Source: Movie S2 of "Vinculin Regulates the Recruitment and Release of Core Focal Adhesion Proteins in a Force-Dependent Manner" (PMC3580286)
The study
Focal adhesions are sites where integrin receptors link the extracellular matrix to the actin cytoskeleton through many plaque proteins, including vinculin. The authors express vinculin mutants in cultured cells and use drugs that disrupt actin or release actomyosin tension to study how vinculin relates to other adhesion proteins.

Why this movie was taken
It compares two proteins that bind the vinculin head, talin and α-actinin, during treatment with the actin-disrupting drug cytochalasin D (listed at 2 µM). Human U2-OS osteosarcoma cells co-express vin880-CFP (vinculin without its C-terminal actin-binding tail), LifeAct-mRFP (labels actin filaments) and either talin-YFP (top row) or α-actinin-YFP (bottom row). Columns, left to right: vin880, talin or α-actinin, LifeAct, overlay. Overlay colours are not defined; they appear to be vin880 blue, YFP-tagged protein green, LifeAct red. One image per minute, 61 frames. No clock or scale bar is visible; the exact moment of drug addition is not stated.

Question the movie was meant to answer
How do the distributions of vin880, talin, α-actinin and actin compare over time during cytochalasin D treatment?

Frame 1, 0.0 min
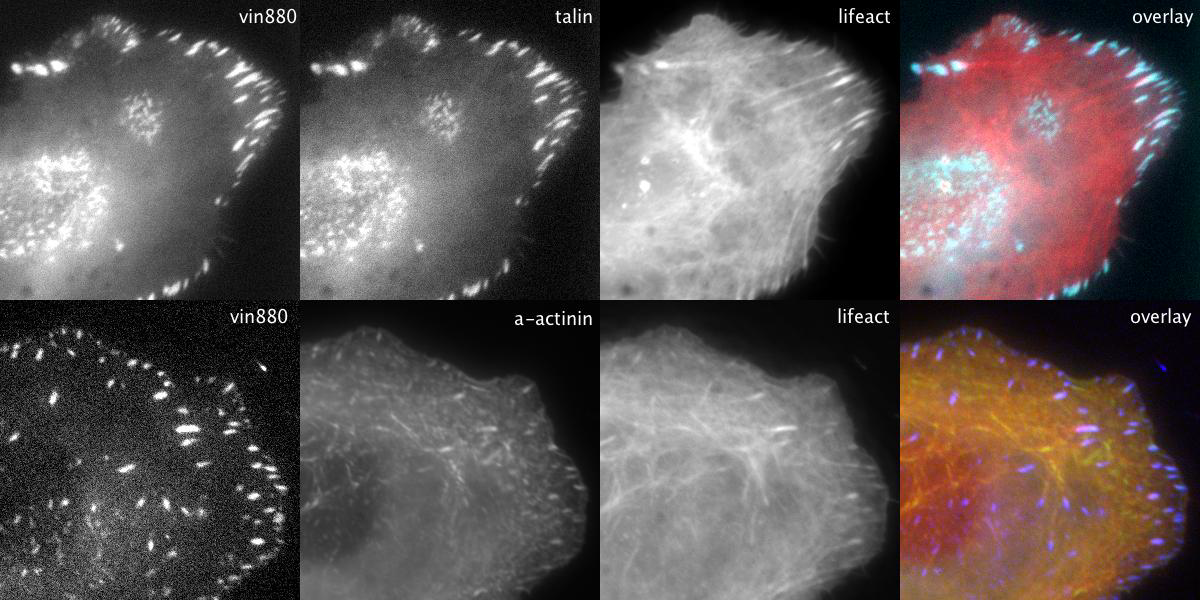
The system is the link between integrins and contractile actin. Talin binds integrin tails and also F-actin, while α-actinin crosslinks actin filaments and can enter adhesions. Full-length vinculin reinforces the link, its head binding talin and its tail binding actin. Vin880 lacks that tail, so it can join an adhesion through its head but cannot grip actin directly. In other work, tailless vinculin keeps talin and integrins in an active, slowly exchanging state. Cytochalasin D caps filament barbed ends and disrupts the network, removing tension, so it should separate proteins anchored on the integrin side from those held by actin.

Both cells still look spread and mechanically intact, with no obvious drug effect. In the talin cell, vin880 and talin mark the same elongated, roughly radial peripheral adhesions, where LifeAct-labelled bundles end, consistent with pulling along their long axes. The two also share a central patch of small puncta and a bright zone deeper in the cell, perhaps ventral adhesions or, in the latter, partly perinuclear signal. In the other cell, vin880 is confined mostly to discrete adhesions at the edge and beneath the cell body. α-Actinin reaches some of these but also follows the LifeAct fibres, so its distribution already spans adhesion and cytoskeleton.

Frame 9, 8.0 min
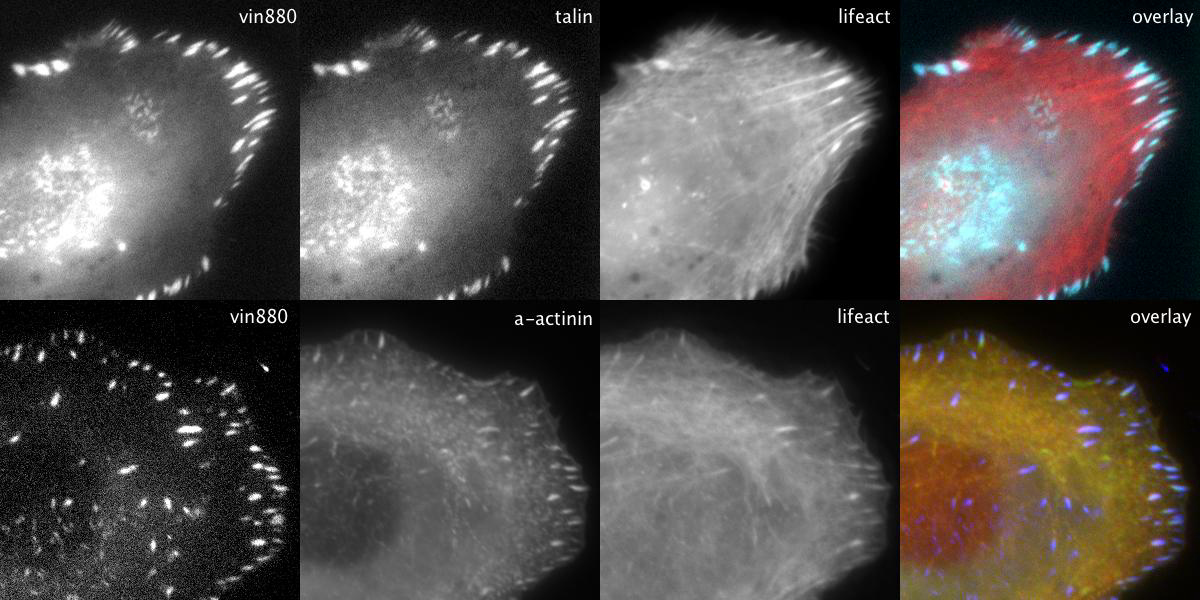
The actin network is remodelling while the main adhesions hold, and the linkage seems still under load. In the talin cell, the smooth bulge on the upper flank shrinks within about 5 min to a spiky margin, and the dense central LifeAct mesh thins. Losing a smooth, lamellipodium-like margin suggests that barbed ends no longer grow there. Actin persists as aligned bundles near the margin and ending on adhesions, and the edge draws in slightly, more concave between anchor points. Together this suggests a weakening network, probably early cytochalasin action, though ordinary remodelling is possible because drug timing is unknown. Vin880 and talin stay together in the large peripheral adhesions, while their central puncta patch fades a little. Their stronger diffuse signal around the cell body may reflect thickening there rather than adhesion growth.

In the other cell, α-actinin loses much of its fibrous pattern inside the cell as the actin fibres blur, yet it becomes clearer as short streaks at peripheral adhesions. Vin880 barely changes in the large adhesions at the right edge, although a few small ones near the upper right corner gain some. So α-actinin is already redistributing with actin, but has not left the adhesions.

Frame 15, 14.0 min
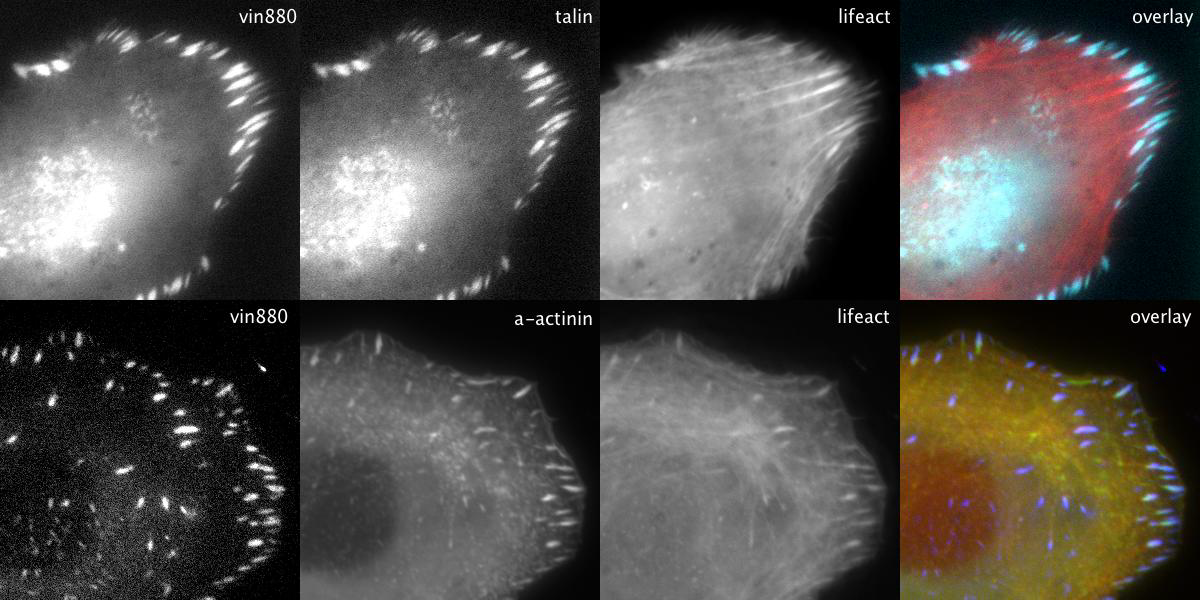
Contractile actin still appears connected to the adhesions, and neither cell shows the abrupt fibre collapse expected once cytochalasin D takes full hold. In the talin cell, LifeAct bundles ending on the large peripheral adhesions stay straight and stand out more as the actin between them becomes smoother. The margin between anchors draws in slightly, consistent with maintained tension. Vin880 and talin keep nearly the same adhesion pattern; their growing haze over the cell body, without new adhesions, fits thickening there.

In the other cell, α-actinin becomes sharper still as elongated streaks at vin880-positive adhesions, where LifeAct is also enriched, and some interior puncta coarsen. It also lines the smoother, arched edge between anchors. Probably α-actinin is concentrating on actin remaining at the adhesions. Because bundles persist, my earlier attribution of the remodelling to early cytochalasin action now looks less secure; contraction before effective drug exposure is an equally good explanation.

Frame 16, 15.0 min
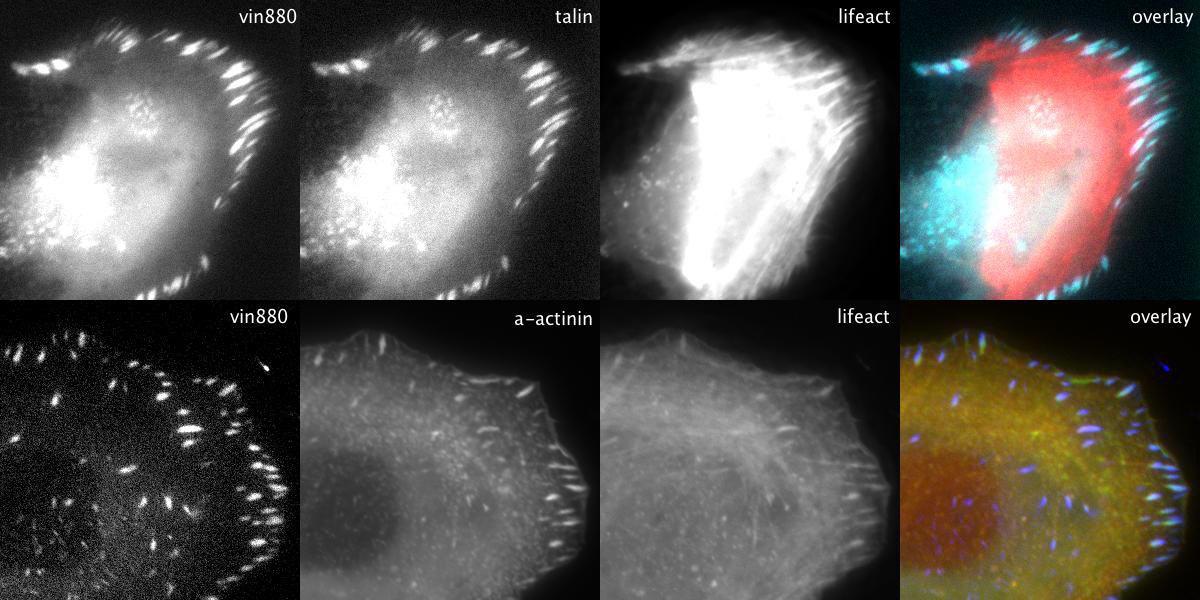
The talin cell's actin network suddenly fails and contracts. Within one minute, LifeAct clears from much of the cell body and piles up in a dense wedge behind the outer adhesions, while the upper flank of the cell is pulled sharply inward. Because actin is lost on one side and gathered on the other, this is mass movement of a network, probably torn and drawn in by myosin. It is the first strong sign of cytochalasin D action, though it does not settle what drove the earlier remodelling.

Vin880 and talin do not follow. Their peripheral adhesions keep their places and shapes, including the cluster left on a thin actin-containing strand, and the central puncta also stay put. This favours retention on the integrin side, although short bundles still reach many adhesions, so tension is not necessarily gone. Their increased haze over the wedge probably reflects thickening.

The other cell changes in the same minute, though without tearing. Small LifeAct and α-actinin puncta begin to multiply inside it as the fibres blur, probably actin breaking up and aggregating, while vin880 and α-actinin remain at adhesions.

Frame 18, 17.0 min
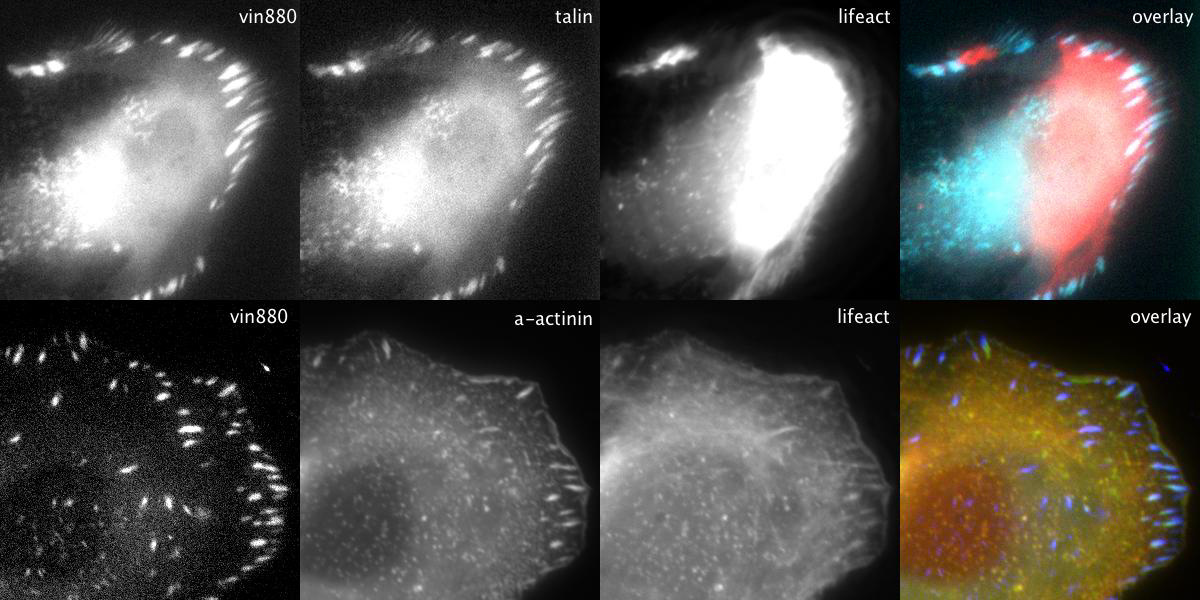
The talin cell's actin has now largely pulled away from its outer adhesions. LifeAct compacts into a shrinking mass, and by 17 min the straight bundles that joined it to the outer adhesion row are no longer distinct, although some remain along the lower flank. On the isolated strand, actin also condenses into a clump between adhesions. Myosin is probably gathering network pieces that have lost their anchors.

Vin880 and talin keep their elongated peripheral adhesions in place, now mostly beyond the dense actin. This is stronger evidence than at 15 min that they are held on the integrin side, without needing visible bundles, though glare from the mass could hide short actin stubs. The central puncta do loosen and shift slightly.

The other cell's network starts to tear between 16 and 17 min. LifeAct thins behind the far end of its upper edge and gathers in a bright wedge beside the nucleus, while the puncta inside the cell keep multiplying. Vin880 stays largely in place, while α-actinin at one upper-edge adhesion tilts and extends inward from it, a first hint that the two are being pulled apart.

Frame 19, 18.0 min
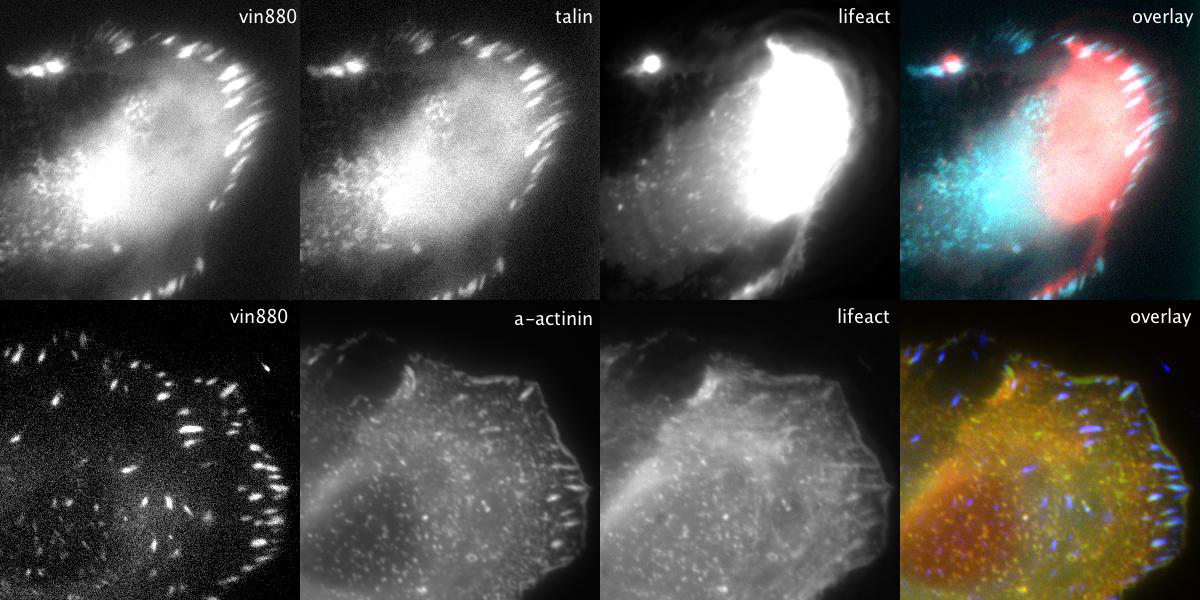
The tear in the second cell opens and its actin recoils, and here α-actinin largely parts from vin880. Within a minute, LifeAct and α-actinin clear from a patch behind the upper edge and gather along its new curved border, as expected if a weakened network under myosin tension loses its local anchorage. The α-actinin streak that was extending from an upper-edge adhesion now lies at that border, carried off with the actin. About half of the vin880 stays at that adhesion; the rest is lost in the same step, and a faint vin880 trace lies in the recoiled streak. So the recoil probably pulled off part of the plaque rather than sliding cleanly past it. A smaller neighbour also dims, whereas larger vin880 adhesions in the cleared patch remain with little α-actinin. Along the intact right edge, α-actinin still sits at adhesions where short actin bundles persist.

In the talin cell, actin keeps compacting: the main mass shrinks, the strand's clump rounds into a ball, and the lower-flank bundles narrow into a tether. The strand separates from the mass, and a fan of fine adhesions on the upper flank between them fades in both vin880 and talin. The large outer adhesions persist.

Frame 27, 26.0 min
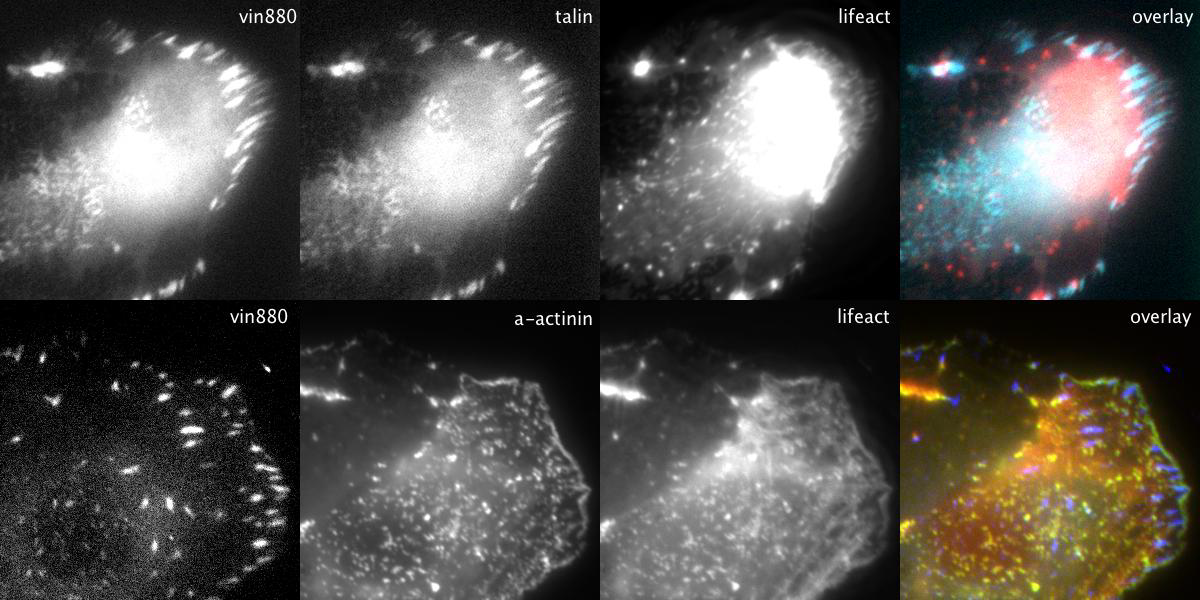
Actin collapse now spreads through both cells, and α-actinin goes with it. In the second cell, the cleared patch widens mainly by 21 min as LifeAct and α-actinin retreat to a diagonal border. A remnant condenses into a bar rich in both, ending at a vin880 adhesion. At 25–26 min this adhesion is drawn out toward the bar, so the bar is probably pulling on it. Along the right edge, the short LifeAct bundles fade and most α-actinin streaks give way to puncta and a thin cortical line, while vin880 keeps its elongated adhesions almost undimmed. The upper-edge adhesions stripped at 18 min fare differently: by 26 min they retain only about a quarter of their vin880. This regional difference argues against bleaching, so vin880 does not hold every adhesion after actin leaves.

In the talin cell, the lower-flank tether is lost between 19 and 20 min, leaving actin clumps near adhesions; elsewhere foci multiply, as expected when cytochalasin-treated filaments aggregate. The main mass shrinks more slowly. Vin880 and talin remain matched, both in the persisting outer adhesions and on the strand, where the two adhesions beside the actin ball merge. Bulk actin bundles are therefore not needed to position talin; integrin binding probably does so, with vin880 perhaps stabilising it, though short unseen filaments could remain.

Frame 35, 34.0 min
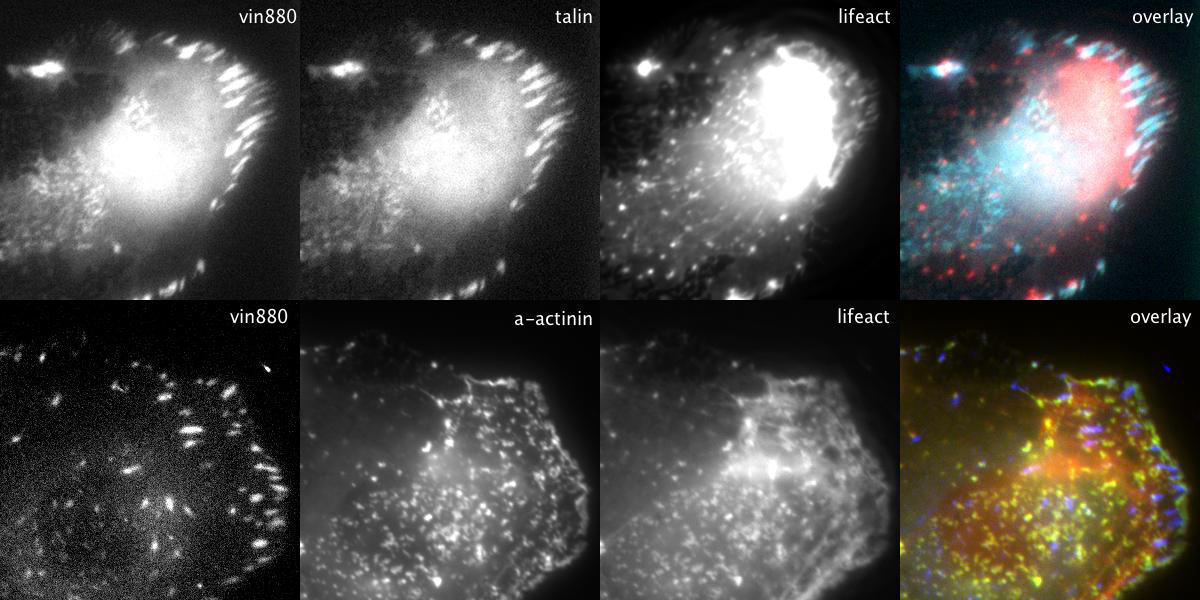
The second cell's remaining contractile actin now loses its anchor, and α-actinin leaves with it. The bar rich in LifeAct and α-actinin slides away from the vin880 adhesion where it ended and exits the field between 31 and 33 min. It takes a little vin880 along: at 27 min a small vin880 fragment lies between adhesion and bar, and within about 3 min the adhesion has relaxed to a compact shape. The bar was thus attached there, and the break probably tore the edge of the plaque while most vin880 held on. The bar probably withdraws by continued myosin contraction toward an attachment out of view.

Elsewhere in this cell, the actin turns into a coarser mesh with open gaps and a denser band behind it. α-Actinin puncta grow and its thin cortical line breaks into spots, consistent with aggregation of crosslinked filament fragments. Most vin880 adhesions hold their positions, but those in the cleared patch dim further, and one below the upper edge stretches out along an α-actinin thread leading to an interior clump, so some still feel a pull.

In the talin cell, the main actin mass slowly compacts further toward the outer adhesion row, and separate foci stand out around it. Vin880 and talin still match in persistent outer adhesions that do not follow this mass.

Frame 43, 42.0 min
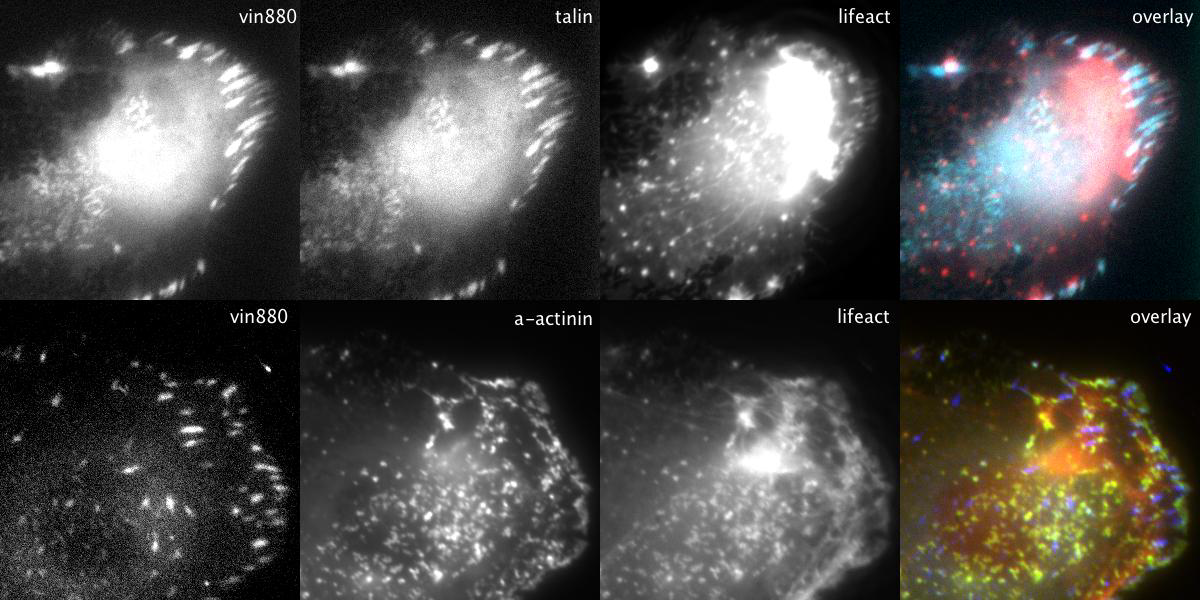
The second cell's weakened actin network goes on contracting into a local focus. Between 34 and 37 min, a diffuse LifeAct band behind the upper edge condenses into a compact mass, which then brightens more slowly while the gaps around it widen and the mesh between them thins into strands. Myosin is probably still pulling on filaments that can no longer regrow, gathering some and tearing others apart. α-Actinin lines several gap borders and stays in puncta, but it is only diffusely raised at the new focus, where LifeAct dominates. So α-actinin follows the actin network without matching it everywhere; perhaps this focus is less crosslinked by α-actinin, or simply thicker. Vin880 adhesions stay put, even those beside the moving actin.

In the talin cell, the main actin mass narrows slightly, and fine LifeAct strands radiate from it among the foci, so some connections remain. Vin880 and talin still match in nearly unchanged peripheral adhesions, again with no sign of following the actin.

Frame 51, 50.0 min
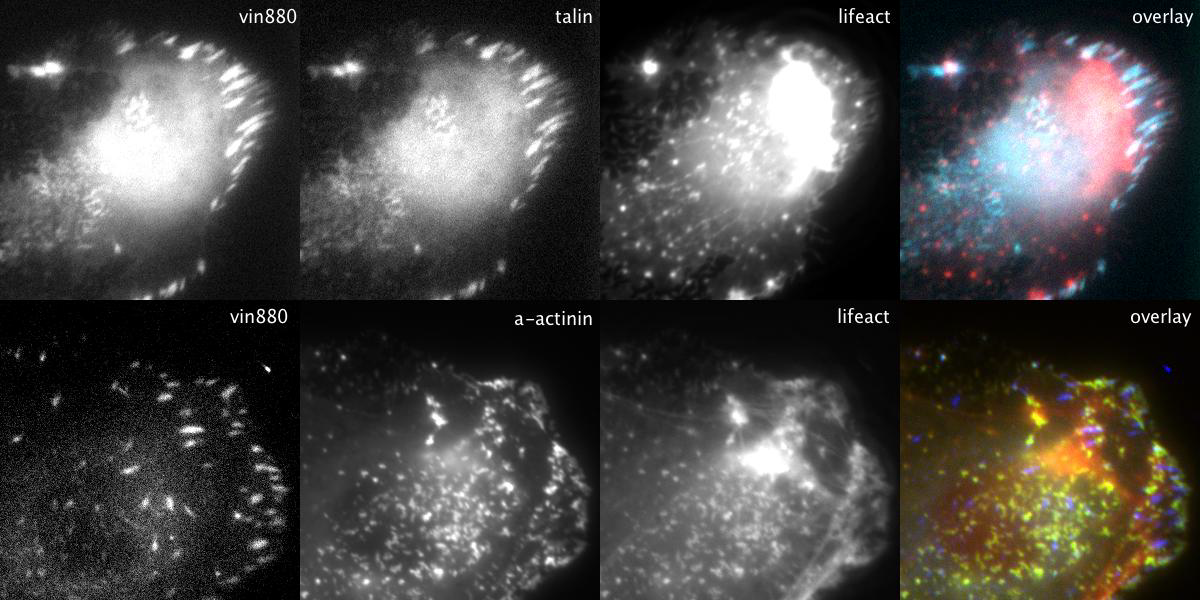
The second cell's actin network keeps coming apart under residual tension, now mostly by thinning and opening rather than by another sudden recoil. The gap between the LifeAct focus and the right edge grows gradually as the mesh across it thins, leaving a strand that runs from the focus to the marginal band. The focus becomes more wedge-shaped along that strand, as if contraction were aligning the surviving actin, though nothing here measures force directly.

α-Actinin thins with the mesh: its fine lines give way to separate puncta, and the thread joining an upper-edge adhesion to an interior clump fades, looking broken by 50 min. Vin880 stays at that adhesion but remains drawn out along the old thread, and it also stays, somewhat dimmer, at adhesions bordering the gap. So losing nearby actin and α-actinin still does not fully release it.

The talin cell approaches a steady state. Its actin mass shrinks slightly, especially at its lower end, and the radiating strands become fainter, while vin880 and talin remain matched in essentially unchanged outer adhesions.

